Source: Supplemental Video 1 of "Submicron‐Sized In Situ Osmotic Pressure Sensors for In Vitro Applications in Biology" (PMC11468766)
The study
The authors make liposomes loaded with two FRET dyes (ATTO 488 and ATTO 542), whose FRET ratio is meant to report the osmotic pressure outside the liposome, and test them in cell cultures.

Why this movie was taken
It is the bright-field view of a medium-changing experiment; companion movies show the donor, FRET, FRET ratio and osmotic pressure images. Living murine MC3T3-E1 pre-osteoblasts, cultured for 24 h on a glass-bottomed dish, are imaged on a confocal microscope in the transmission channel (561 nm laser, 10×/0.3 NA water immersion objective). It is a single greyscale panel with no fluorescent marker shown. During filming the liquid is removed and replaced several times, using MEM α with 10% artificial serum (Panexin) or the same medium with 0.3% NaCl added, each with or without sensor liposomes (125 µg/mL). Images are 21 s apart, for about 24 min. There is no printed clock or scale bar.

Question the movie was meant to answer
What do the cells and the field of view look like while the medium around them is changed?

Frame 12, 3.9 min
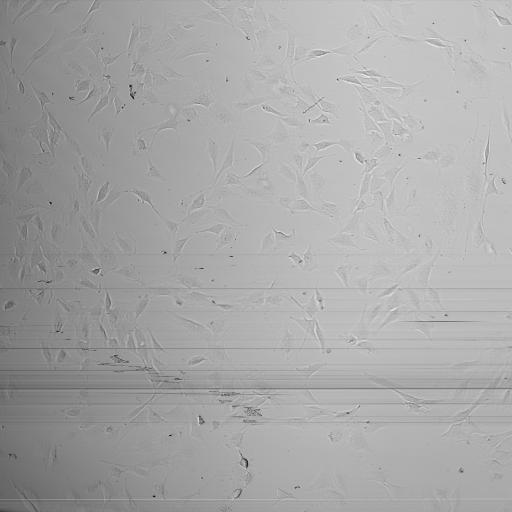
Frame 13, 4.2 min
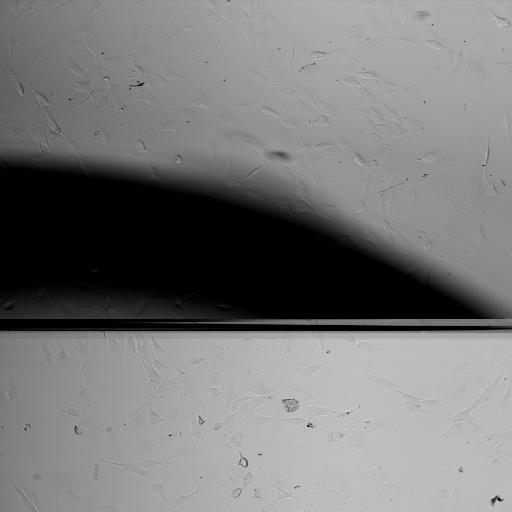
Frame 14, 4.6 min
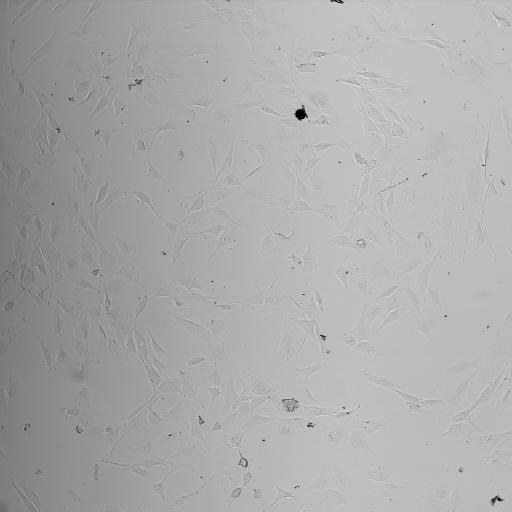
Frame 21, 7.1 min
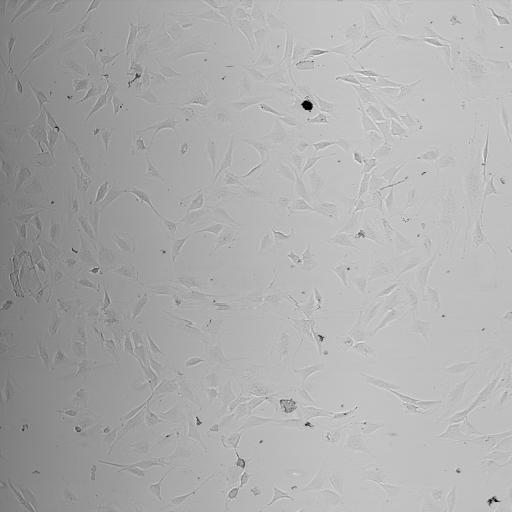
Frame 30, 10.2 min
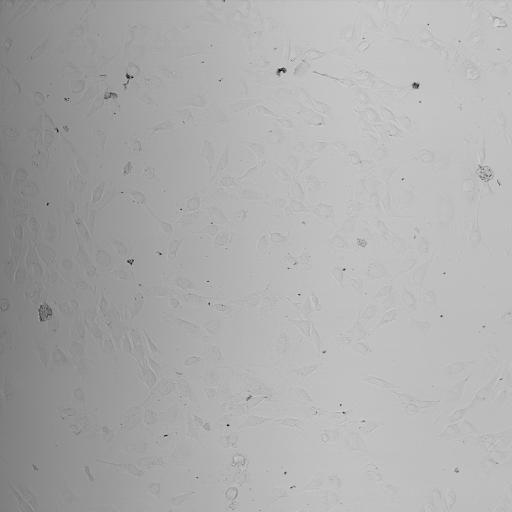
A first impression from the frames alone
The response depends on history: the second nominal salt step creases cells that the first left smooth. Seen: after the first 0.3% NaCl addition the cells keep smooth, angular outlines for about five minutes. After the second, many of the same cells have crumpled, dark centres within about one frame, and these persist. Between the two, the cells became rounder. Known: swelling can unfold or add plasma membrane and can trigger loss of KCl and organic osmolytes, so a later return to high salt can shrink a cell below its earlier volume. Inference: the swollen interval may have left excess membrane, or fewer internal solutes, so that the same load now buckles the cortex. Other explanations are a larger real step, liposomes acting on the membrane, cumulative injury, or focus. The first salt medium carried no sensor, so this experiment does not verify its osmolarity at the cells.

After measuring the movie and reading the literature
Second salt step crumples cells; first did not
In one filmed field, bone-precursor cells stayed smooth in a first salty medium but most crumpled within about 20 seconds of a second one; the paper's own sensors suggest the second solution was saltier than its label, so the cells' history need not be the cause.

The cause cannot be settled from this recording: the first salt medium carried no sensor, there is one field and one sequence, and no control gives the second solution as a first exposure. What can be settled is that the cells look different.

In the first nominal 0.3% NaCl exposure the pre-osteoblasts keep smooth, angular outlines; 0 of 109 debris-free patches pass 1.5 times their baseline texture. In the second, 64 of 109 do, and 37 of 80 among patches chosen without reference to the outcome. So most, not all, crease: 45 of 109 stay below the threshold. The change follows arrival of the liquid within about 21 s and lasts to the end, about six minutes. Cell shadows in the sensor fluorescence fade at the same moment, 0.80 to 0.96-0.98 of surroundings, as expected of flattening, though a focal shift could contribute. Focus was not identical in the two salts, but specks in the second match the baseline, when cells were smooth.

Between exposures the cells rounded, by eye, when sensor-bearing medium replaced the salt. They then sat among liposomes for eight minutes with 1 of 109 patches changed, so liposomes alone are unlikely.

The reader's inference, that history made the difference, needs equal steps. The companion channels argue against assuming them. Field FRET/donor rises about 1.75-fold (1.6 to 1.95 by background), where the authors' calibration allows about 1.10 between these media. Even the lowest of 256 blocks in the second salt is about as high as the highest in normal medium. The published map decodes to about 237% in normal medium, near the calibrated 245%, and 286-305% in the second salt, beyond the 270% end point. Its white pixels have higher ratios, consistent with over-range. Against this: the ratio drifts with brightness, display scaling is unknown, coloured pixels alone exceed the end point modestly, and a sensor fault would look alike.

The simplest reading is ordinary, fast hyperosmotic collapse from a step larger than its label (about 55%); history as main cause is perhaps 17-20%. The nearest paper opened, PMC4490354, shows passive membrane remodelling when osmolarity rises after swelling, but with only 2% added membrane area; PMC8649806 shows fast height loss. What is left is one unexplained, unmatched comparison.

The source paper's figures of this experiment, S17 to S19, stop at the moment of addition, and the passages read discuss neither creasing nor over-range ratios. Osmometer readings of both salt media, or the second solution given first, would decide.

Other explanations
1. History (osmolyte loss during swelling and/or surplus membrane) as main cause, about 20%. FOR: the same cells looked swollen for about 8 min between exposures. AGAINST: one sequence, steps not shown equal, sensor reads a supranominal second step; in PMC4490354 3 min in 50% hypo-osmotic medium raised membrane area only 2%, which weakens the surplus-membrane version. Needs a matched first exposure; cannot be run here.
2. First step weaker than nominal (residual film, mixing, mis-made medium), about 10%; compatible with the best explanation. FOR: 0/109 patches changed in salt 1. AGAINST: cells swelled when salt 1 was replaced by near-iso medium, so salt 1 was probably hypertonic to some degree.
3. Liposomes alone, under 5%: the same 125 ug/mL bathed the cells from fr 29 to 51 with 1/109 patches changed. Liposomes combined with salt are not excluded.
4. Dilution by sensor stock, 10 uL of 0.05% NaCl in 800 uL: about 1% change, too small.
5. Focus as sole cause, about 5%: specks in salt 2 match baseline, when cells were smooth; but focus differed from salt 1 and may affect shadows and contrast size.
6. Cumulative injury, about 5%: AGAINST, onset across the field within about one frame of the addition. No viability marker, so untested.

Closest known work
Nearest opened: PMC4490354 (Kosmalska 2015). Adherent cells returned from hypo- to iso-osmotic medium form vacuole-like dilations at the substrate almost at once and passively, driven by confined water, and resorb them within minutes. Same: osmotic rise after a swollen interval, immediate remodelling. Different: membrane imaging, mild return step, resorbed in minutes, whereas these creases last at least 6 min; no matched first-versus-second salt exposure in the passages read.
PMC8649806 (opened): HeLa volume and height fall mostly within the first minute of hyperosmotic shock. Same: speed and height loss. Different: no creasing or history test in the passages read.
PMC6973338 (abstract only): hyperosmotic dehydration shrinks HL-60/S4 cells to about 2/3 and condenses chromatin, a possible source of dark centres.
PMC10579240 (abstract only): traction force follows volume in both shocks.
Left as new: only the unequal response to two nominally equal salt additions in MC3T3-E1, in one field, unexplained. No such report was found in open titles and abstracts; closed-access volume-regulation work was not searchable.

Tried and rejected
Whole-field contrast is confounded by debris, bubbles and focus settling; replaced by aligned debris-free patches. Selection bias checked with baseline-chosen patches. Evaporation before salt 2 rejected: ratio does not rise over fr 44-50. White ratio-map pixels as merely dim: not supported, although dim early frames do whiten (0.19 at fr 30, 0.08 at fr 32). Dilution by sensor stock rejected by arithmetic. Defocus as sole cause not supported, but focus was not equal in the two salts. No MPa value attempted for salt 2. Cell footprint in salt 1 was not segmented (too little contrast), so modest smooth shrinkage there is not excluded.

